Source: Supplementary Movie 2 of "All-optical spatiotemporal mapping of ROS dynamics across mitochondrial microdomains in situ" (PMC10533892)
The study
The authors use light to make reactive oxygen species (ROS) inside mitochondria of living cultured cells and follow hydrogen peroxide with a fluorescent sensor, to learn how ROS move between mitochondrial compartments and across the cell.

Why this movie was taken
It is the no-stimulation control for experiments in which one spot in a cell receives 5 s pulses of 561 nm light. Cells (HEK293T, from the accompanying text; the file does not name the line) carry two proteins in the mitochondrial matrix. Left, grey: KillerRed, a red protein that makes superoxide when strongly lit and bleaches as it does so. Right, colour map (presumably dark purple low, yellow high): HyPer7, excited at 488 nm, brighter when oxidised by hydrogen peroxide. Both panels show the same field. No spot pulse is given; KillerRed is imaged at the lowest usable laser power because imaging it can itself make a little ROS. 241 frames, about 5 s apart, clock 00:00 to 20:00 (mm:ss). No drift or bleaching correction. Scale bar 5 µm.

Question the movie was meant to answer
During 20 min of imaging without a light pulse, what happens, if anything, to KillerRed and HyPer7 brightness and to the shape and position of the mitochondria?

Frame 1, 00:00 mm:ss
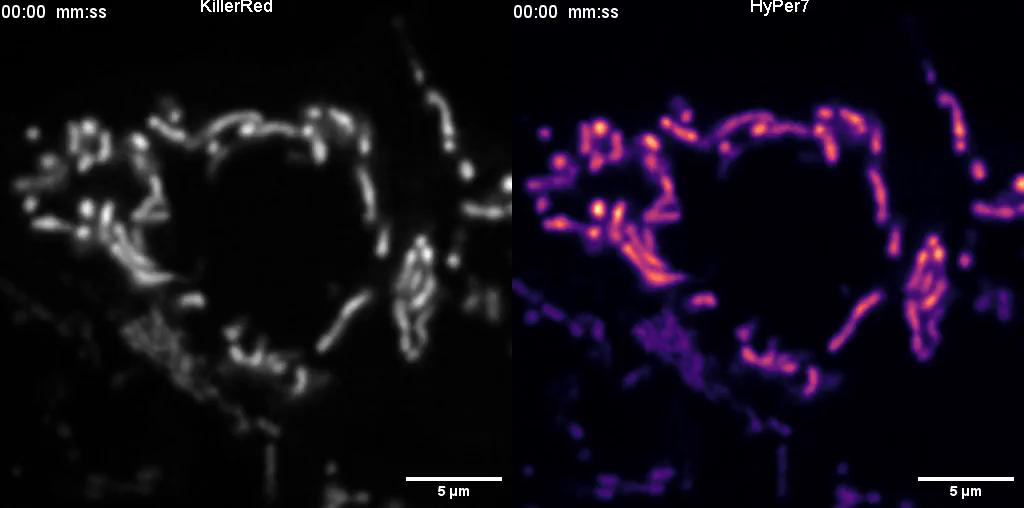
Mitochondria in these cells, HEK293T according to the text, ring a large unlabelled space that is almost certainly the nucleus, as short rods, longer tubules and rounded bodies. Some of the dots may be tubules cut end-on by the focal plane. KillerRed and HyPer7 trace the same structures, as expected for two proteins sharing the matrix.

Normally, the respiratory chain leaks a little superoxide, matrix superoxide dismutase turns it into hydrogen peroxide, and peroxiredoxins remove most of that. HyPer7 is oxidised by the peroxide and reduced again mainly by the thioredoxin system, so its signal follows the balance between production and removal. Strongly lit KillerRed would add superoxide at the front of this chain. Here it receives only weak imaging light, so the test is whether imaging alone shifts redox state, bleaches KillerRed or disturbs the mitochondria.

At the start, the mitochondria are discrete and mostly slender, with no general swelling. HyPer7 is brightest in certain dots and rods, but KillerRed is often bright there too, so matrix thickness or protein amount probably explains much of this. The dimmer mitochondria below are weak in both channels, probably belonging to lower-expressing neighbours or lying partly out of focus. With single excitation, one frame cannot give absolute oxidation; this is the baseline.

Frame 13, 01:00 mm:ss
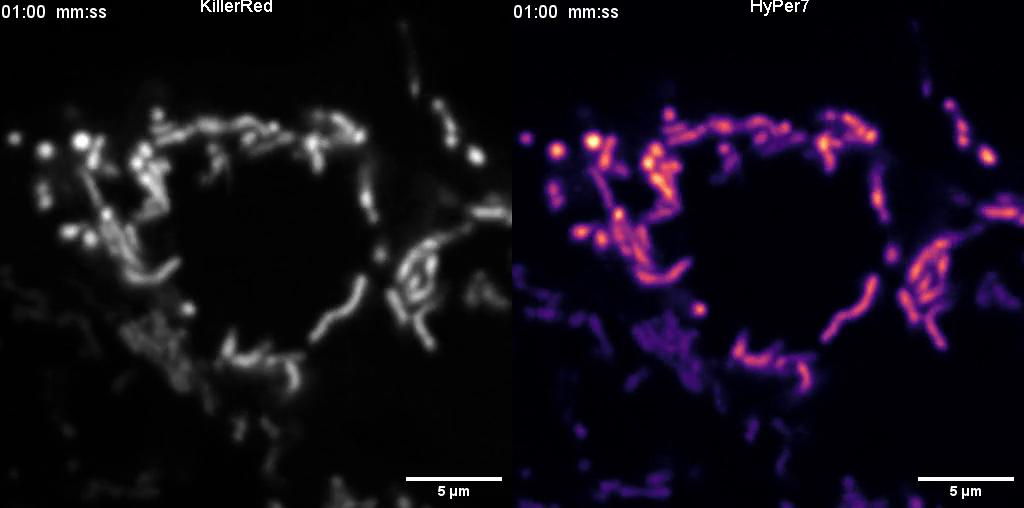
The mitochondria spend this minute moving and remodelling, with no sign of a cell-wide oxidative response. In the bundle left of the nucleus, one tubule end swings from lying flat to curling up along the nuclear edge. In the cluster on the opposite side, a free end extends downward within 10 s, and by 00:50 a thin strand reaches outward toward a neighbouring mitochondrion. Motors on microtubules probably do much of this pulling.

The small ring-like group at the far left resolves into separate dots and rods by 00:20, and a slender tubule beyond the upper right becomes a row of beads from about 00:40. Fission or matrix pearling could explain either, but so could tubules tilting out of the focal plane.

HyPer7 brightens in the segment left of the nucleus around 00:40–00:50, but KillerRed brightens there too, so matrix crowding or overlap is likelier than local peroxide. KillerRed shows no obvious bleaching, and the mitochondria have not swollen generally.

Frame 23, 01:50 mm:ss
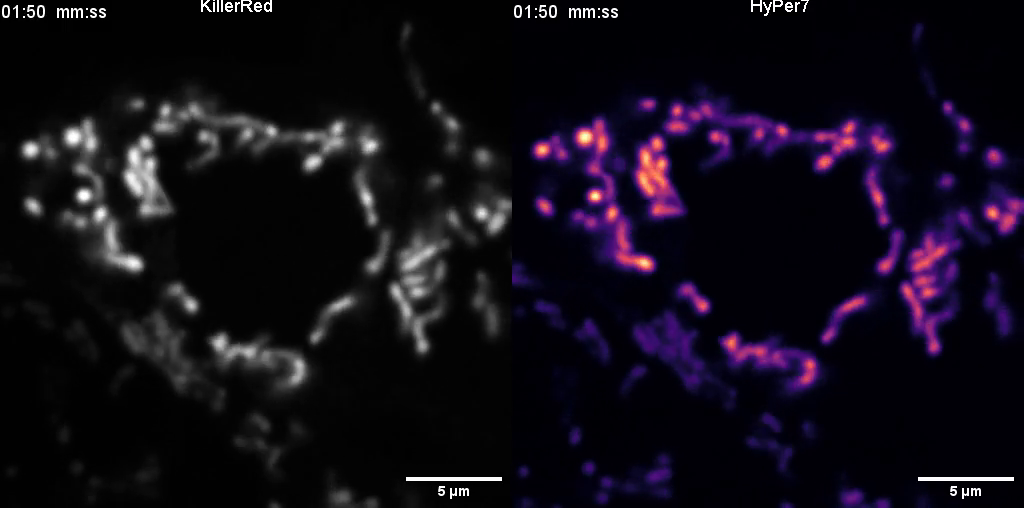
The mitochondria keep remodelling piece by piece, with redox state apparently steady. Left of the nucleus, the tubule end that had curled along the nuclear edge flattens and draws back by 01:25, leaving a short, blunt foot. Its tip brightens in both KillerRed and HyPer7, so matrix packed into less length, or a tubule tilting along the optical axis, is likelier than local peroxide. The same reasoning applies to a round mitochondrion nearby that brightens by 01:25, probably by moving into focus.

On the opposite side, the strand from the cluster still points toward its outer neighbour at 01:35, but the two look separated by 01:50. A lost contact, fission or a move out of focus would all fit. The cluster's segments meanwhile rearrange into rung-like rows, and the dot beside it on the nuclear edge lengthens into a short rod, probably a tubule tilting into the plane.

KillerRed shows no clear general bleaching, and general swelling is still absent.

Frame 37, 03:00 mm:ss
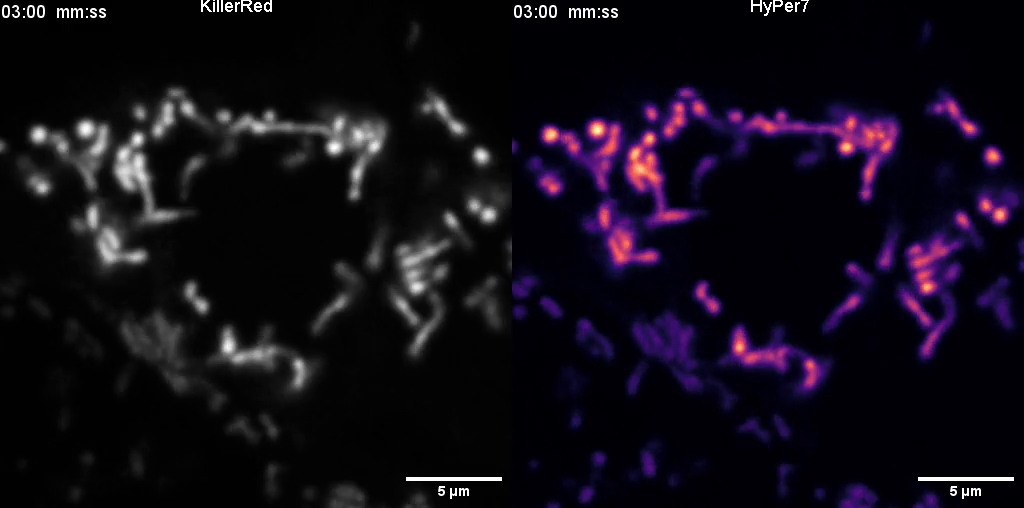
The mitochondria are being pulled and reshaped along the nuclear edge, with no sustained rise in HyPer7. Left of the nucleus, the flat foot of the segment just above the short, blunt one sharpens by 02:00 and then lengthens into a tapered spike, its tip advancing about 1 µm across the nuclear outline while a thin neck links it to the bundle. The blunt foot below stays in place as a short rod, so traction acts on one end and spares its neighbour. The spike's shape suggests pulling at the tip, probably by microtubule motors, with the tubule sliding over or into a dip in the nuclear surface. The wavy tubule beside it straightens by 02:25, as if under tension, and by 03:00 a gap separates it from the segment below; fission, retraction or tilt could explain this.

Beyond the upper right, scattered beads gather by 02:35 and form a continuous rod by 03:00. This makes permanent fragmentation less likely there, and fits reversible pearling, fusion or tubules turning into the plane.

A bright round mitochondrion on the left fades and returns within 20 s in both channels, so focus is likelier than peroxide. KillerRed still shows no clear bleaching, and there is no general swelling.

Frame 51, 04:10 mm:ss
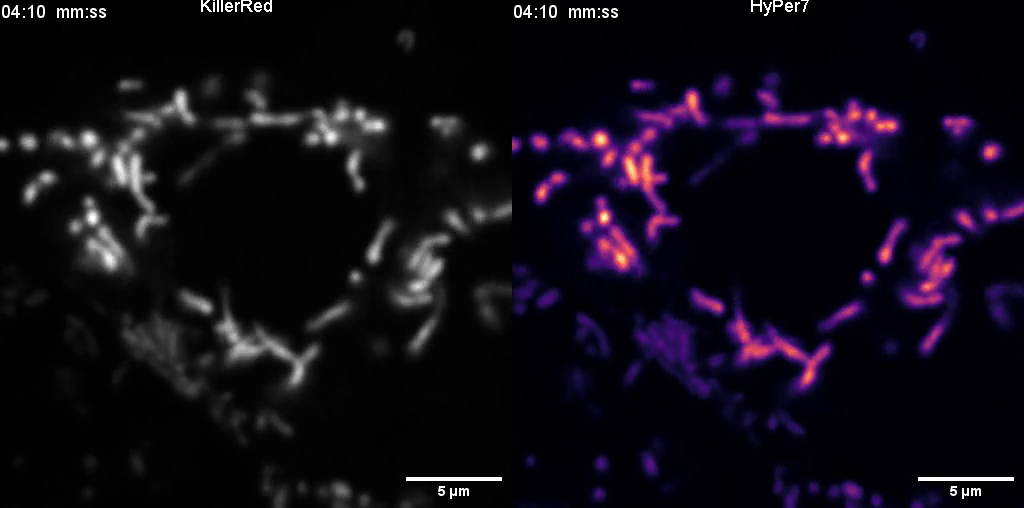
The mitochondria continue to be stretched and released while redox state appears steady. Left of the nucleus, the spike holds its length until about 03:45, tilting slightly, then draws back by 04:00 and ends as a short, hooked foot still joined to the bundle. Loss of motor grip followed by elastic recoil would fit, but so would the tip leaving focus. Along the upper nuclear edge, a short, faint tubule becomes a straight, thin strand nearly 4 µm long, and below the nucleus a blunt end turns into a tapered point. Both look drawn out, though tilt may contribute.

On the opposite edge, a bent tubule's tip appears as a separate dot by 04:00, consistent with fission or a connection out of plane. The rod beyond the upper right shrinks to small pieces again, so its gathering at 03:00 did not last.

One left-hand dot brightens in both KillerRed and HyPer7 by 04:10, which argues against a purely local peroxide rise. KillerRed shows no clear bleaching, and there is no general swelling.

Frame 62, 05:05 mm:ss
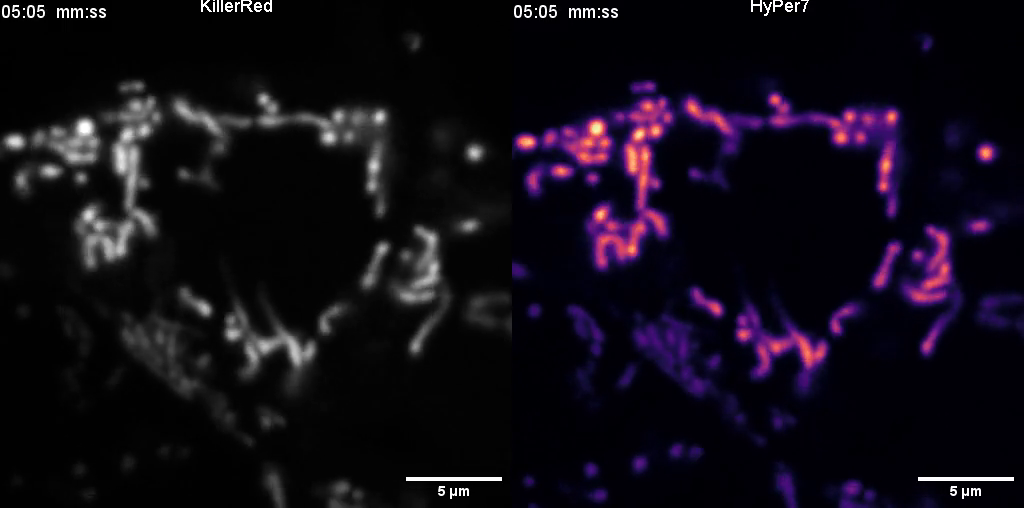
The mitochondria are going through short cycles of pull and release, again without a general rise in HyPer7. Left of the nucleus, the hooked foot puts out a new tapered spike by 04:40, then loses it by 04:45. Growth over about 20 s and loss within 5 s fits motor traction followed by detachment and recoil, although the tip could also have dipped out of focus. The straight strand at the upper nuclear edge goes slack, hooking at its free end by 04:40 and folding into a kinked, forked shape by 05:05, as expected if tension was lost. Below the nucleus, a second thin projection joins the first, and both reach over the nuclear outline.

The left-hand cluster opens from packed loops into a zigzag, and one limb now touches the bundle above; this could be overlap or fusion. Small dots gathering nearby may be fragments or tubules seen end-on.

The brightest round mitochondrion is bright in both channels, which again argues against local peroxide. KillerRed is about 6% dimmer relative to HyPer7 than at the start, possibly the first sign of bleaching, and general swelling is absent.

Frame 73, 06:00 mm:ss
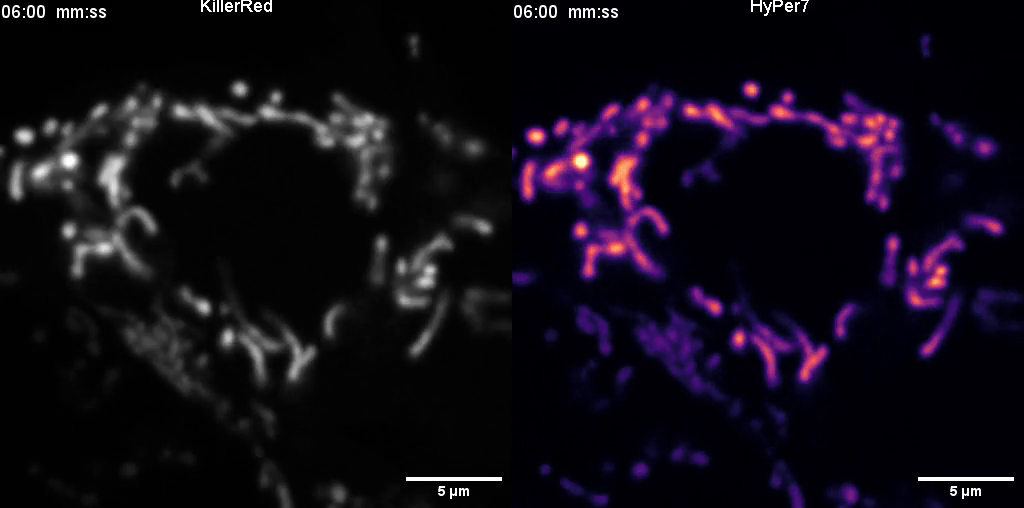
The mitochondria keep probing toward one another, but the contacts are brief and no oxidative burst accompanies them. The left-hand cluster puts out a faint limb by 05:15 that nearly bridges the gap to the short rod below. By 05:40 the limb ends well short of the rod, and at 06:00 it is a sharper, blunt arm. Motor-driven extension followed by detachment would fit, with focus also contributing; nothing suggests lasting fusion. Across the nucleus, the cluster's upper limb meets its outer neighbour around 05:30, but a gap is visible by 06:00, consistent with touch and release.

Above the left-hand cluster, the packed group opens into two rows of dots by 05:30. The two parallel tubules beside the nucleus become one thick segment, through fusion or close stacking.

The brightest round mitochondrion is lost at 05:50, and a similar one appears about 2 µm away at 06:00, possibly the same organelle. Both channels change together, favouring movement and focus over peroxide. KillerRed, however, is now about 10% dimmer relative to HyPer7 than at the start. The two proteins share the matrix, so defocus should dim both; HyPer7 has held its level, and slow KillerRed bleaching by the imaging light is the likeliest cause. General swelling remains absent.

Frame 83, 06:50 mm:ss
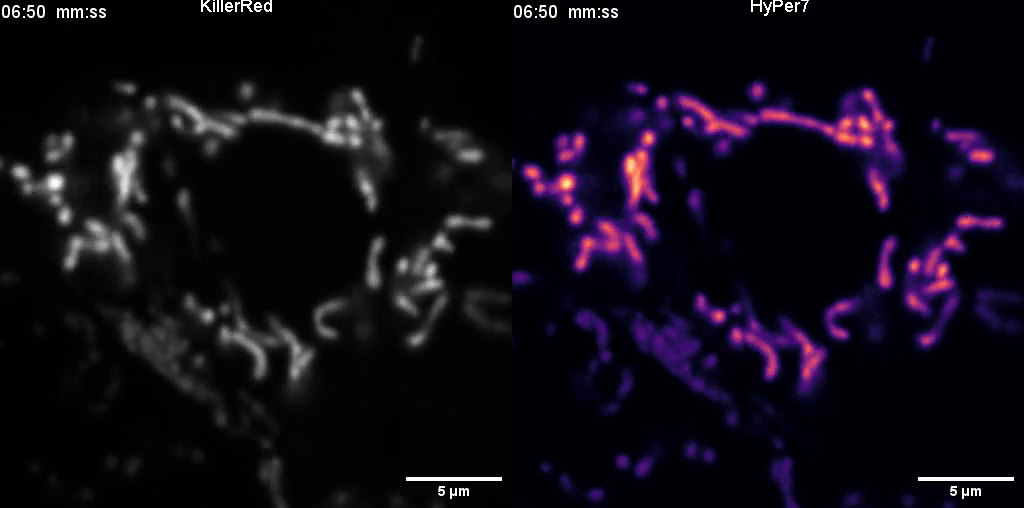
The mitochondria are still being drawn out and let go, and one piece now seems to leave its parent. At the upper nuclear edge, the slack, forked tubule condenses by 06:10 into a short spindle, and its link to the bundle is no longer visible by 06:25. The spindle then moves about 1 µm further along the nuclear outline, with a thin strand reaching ahead of it around 06:40. Fission followed by motor traction on the leading end would fit, although the connection may persist out of focus.

Left of the nucleus, the arched tubule extends briefly at 06:10, curls back and ends as a short rod, another pull and release. The left-hand packed group loosens into chains of dots, by fragmentation, pearling or tilt. Opposite, the cluster's lower rod swings up to touch it, while a short arc on the nuclear edge becomes a hook.

The brightest round mitochondrion drifts about 1 µm, bright in both channels throughout, so its HyPer7 signal need not mean local peroxide. HyPer7 shows no general rise, while KillerRed keeps fading slowly and is about 11% down relative to HyPer7. There is no general swelling.

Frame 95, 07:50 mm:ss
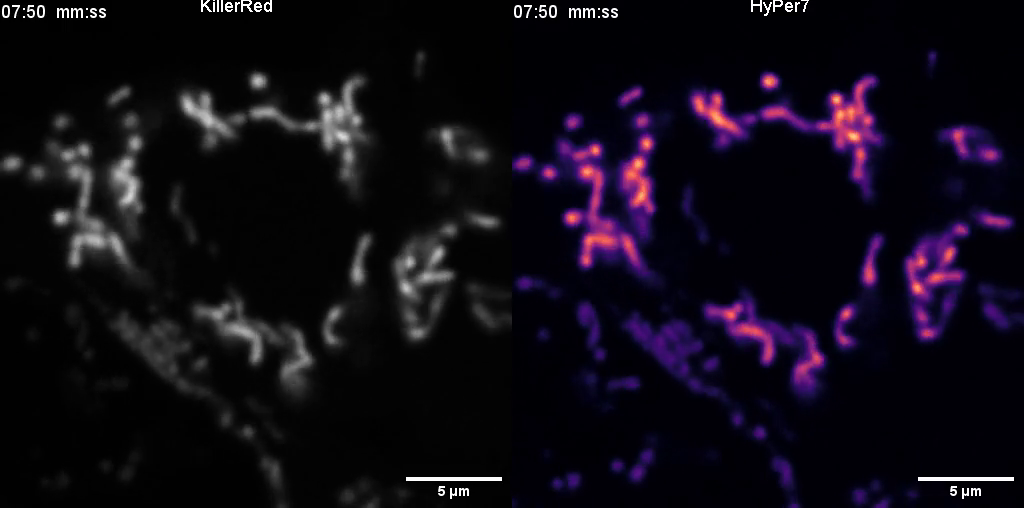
The mitochondria are still extending and regrouping, and one contact now looks like a candidate fusion. The left-hand cluster puts up a limb by 07:10, which swings upright and lengthens to about 3 µm by 07:50, probably motor-driven. By 07:40 its tip reaches the site of the brightest round mitochondrion, whose intense signal disappears from both channels between 07:30 and 07:40. Fusion would spread its matrix proteins along the limb, but departure from focus fits equally well.

The thick segment beside the nucleus opens into a zigzag of beads, making close stacking likelier than lasting fusion of the two tubules. A curved bridge to the cluster below lasts only about 20 s. The faint spindle along the left nuclear edge is drawn into a thin strand, while the upper-right cluster sends out a hooked arm.

HyPer7 shows no general rise and general swelling is absent, so this remodelling needs no light pulse. KillerRed is about 12% down relative to HyPer7, consistent with continued slow bleaching by the imaging light.

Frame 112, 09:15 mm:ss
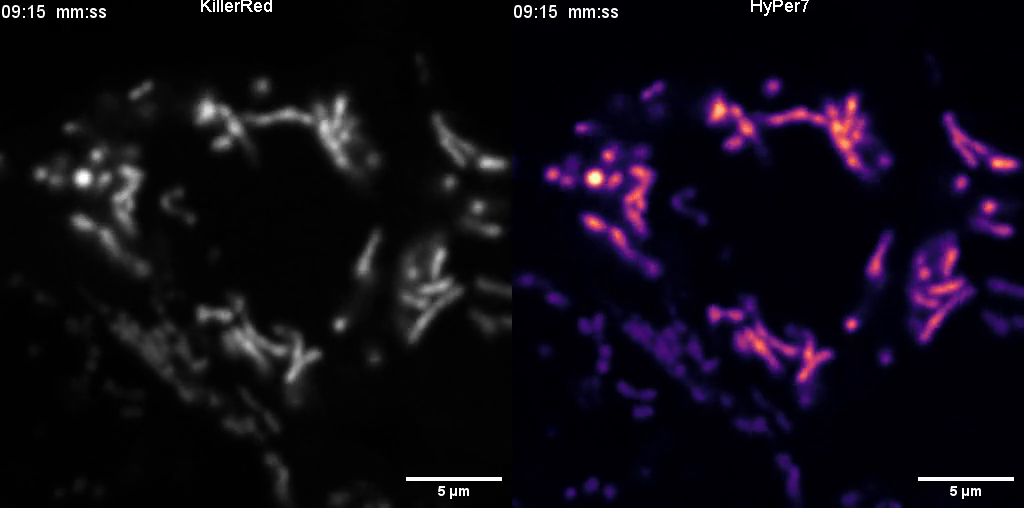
The mitochondria keep being pulled straight and released, and last interval's candidate fusion now looks weaker. By 07:55 a very bright round mitochondrion sits again at the tip of the left-hand limb, and it stays intense to 09:15. If it is the same organelle, it had probably left focus rather than emptied its matrix into the limb. The limb fades around 09:00 and is lost by 09:15, while its parent cluster straightens into a slanting pair of rods; detachment, retraction or tilt could explain the loss.

The faint strand along the left nuclear edge holds its length until about 08:45, then curls into a hook by 09:00, as expected if tension at an end was released. The wavy tubule above the nucleus pulls taut over the same period. Opposite, the small arc straightens by 08:45, then shrinks to a dot with a faint thread toward the rod above, perhaps a thinned connection.

The bright round mitochondrion is intense in both KillerRed and HyPer7, so local peroxide need not be involved. HyPer7 shows no general rise and general swelling is absent, while KillerRed has slipped to about 15% down relative to HyPer7.

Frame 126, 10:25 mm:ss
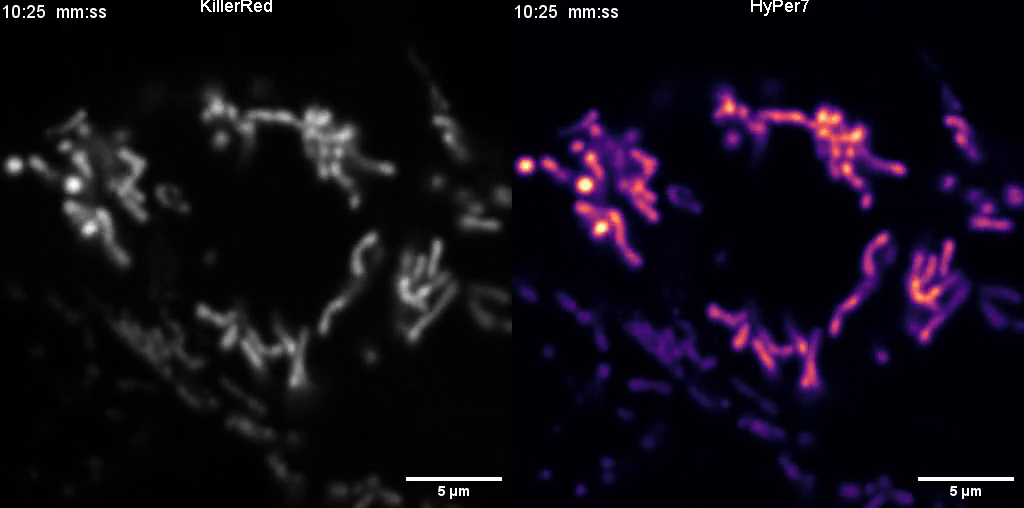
The mitochondria reconnect and curl without any abrupt change in HyPer7. On the nuclear edge opposite the left-hand cluster, the dot and the rod above it become one continuous tubule by about 09:50, roughly 5 µm long. The faint thread between them at 09:15 was therefore probably a real link, thin or mostly out of focus, and the arc had not simply shrunk. The tubule's upper end then curls, briefly looping at 10:00–10:15.

The faint hook by the left nuclear edge bends round into a small ring by about 09:50 and still looks nearly closed at 10:25. Its ends may have fused, or may only overlap.

On the left, one intense round mitochondrion becomes three: a bead brightens against the lower tubule by 10:15, and another moves in from beyond the field. In other cells, rounding and rings can accompany stress, but these beads are bright in both KillerRed and HyPer7, so dense or locally widened matrix is likelier than peroxide. HyPer7 averages under 10% above its start, too little to separate from focus and shape. KillerRed is about 19% down relative to HyPer7, as slow bleaching would give, and most mitochondria stay slender.

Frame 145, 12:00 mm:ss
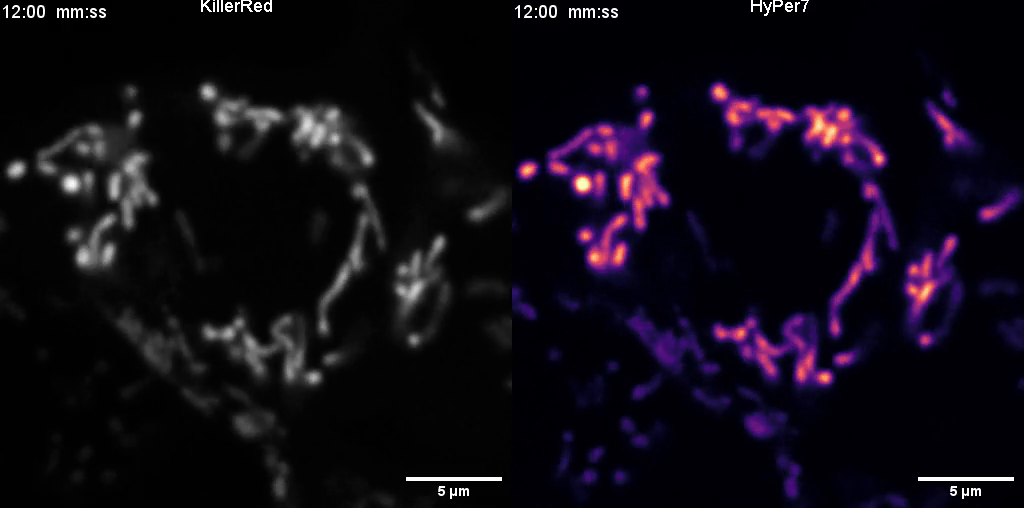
The mitochondria are being uncoiled and drawn out along the nuclear edge, again without an abrupt change in HyPer7. The faint ring by the left nuclear edge opens by 10:55, shows as a short rod at 11:10 and is a thin strand about 3 µm long by 12:00. Overlapping ends now look likelier than fused ones, with traction probably pulling the coil straight, though tilt may contribute.

On the opposite edge, the tubule's curled upper end unfolds into a narrow, inverted V by 11:30. A gap below it closes by 11:45, so it was probably a thin or out-of-plane stretch, and the apex then reaches toward the cluster above without clearly joining it.

In the left-hand group, the lower tubule bends into a horseshoe by 10:55, then reaches the bundle above around 11:30–11:45 before shifting away, more consistent with contact than stable fusion.

The intense beads dim and return in both channels, so focus or matrix geometry explains them better than peroxide. HyPer7 stays close to its starting level, at most about 10% up, while KillerRed is about 21% down relative to it, consistent with continued bleaching. General swelling is absent.

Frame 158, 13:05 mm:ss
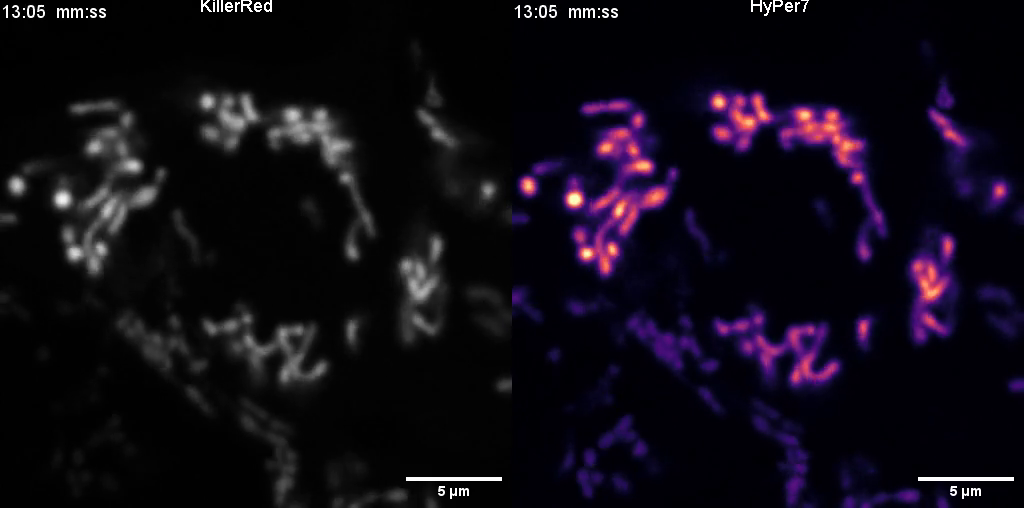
The mitochondria are being pulled into thin threads and broken or rerouted along the nuclear edge, without an abrupt change in HyPer7. On the edge opposite the left-hand group, the long tubule kinks by 12:20 and a gap opens at the kink by 12:30. Over the next 20 s the lower piece draws in from the gap by about 2 µm, leaving a short rod well below a hooked strand. Fission with recoil would fit, as would the middle leaving focus. The strand's upper end now looks continuous with the cluster above, possibly a new connection but perhaps only overlap.

Left of the nucleus, tubules line up in parallel, and by 12:45 one end thickens and sends a very thin thread over the nuclear outline. By 13:05 the thread is shorter, with a small bead at its tip. In other cells, kinesin pulls such thin tubules from mitochondria [PMC7478960]; that is probable here.

The thickened end is bright in both channels, so local peroxide need not be involved. Below, a broad, dim mitochondrial patch resolves into slender parallel tubules, arguing against swelling there. HyPer7 averages roughly 10% above its start at most, and KillerRed is about 23% down relative to it, as slow bleaching would give.

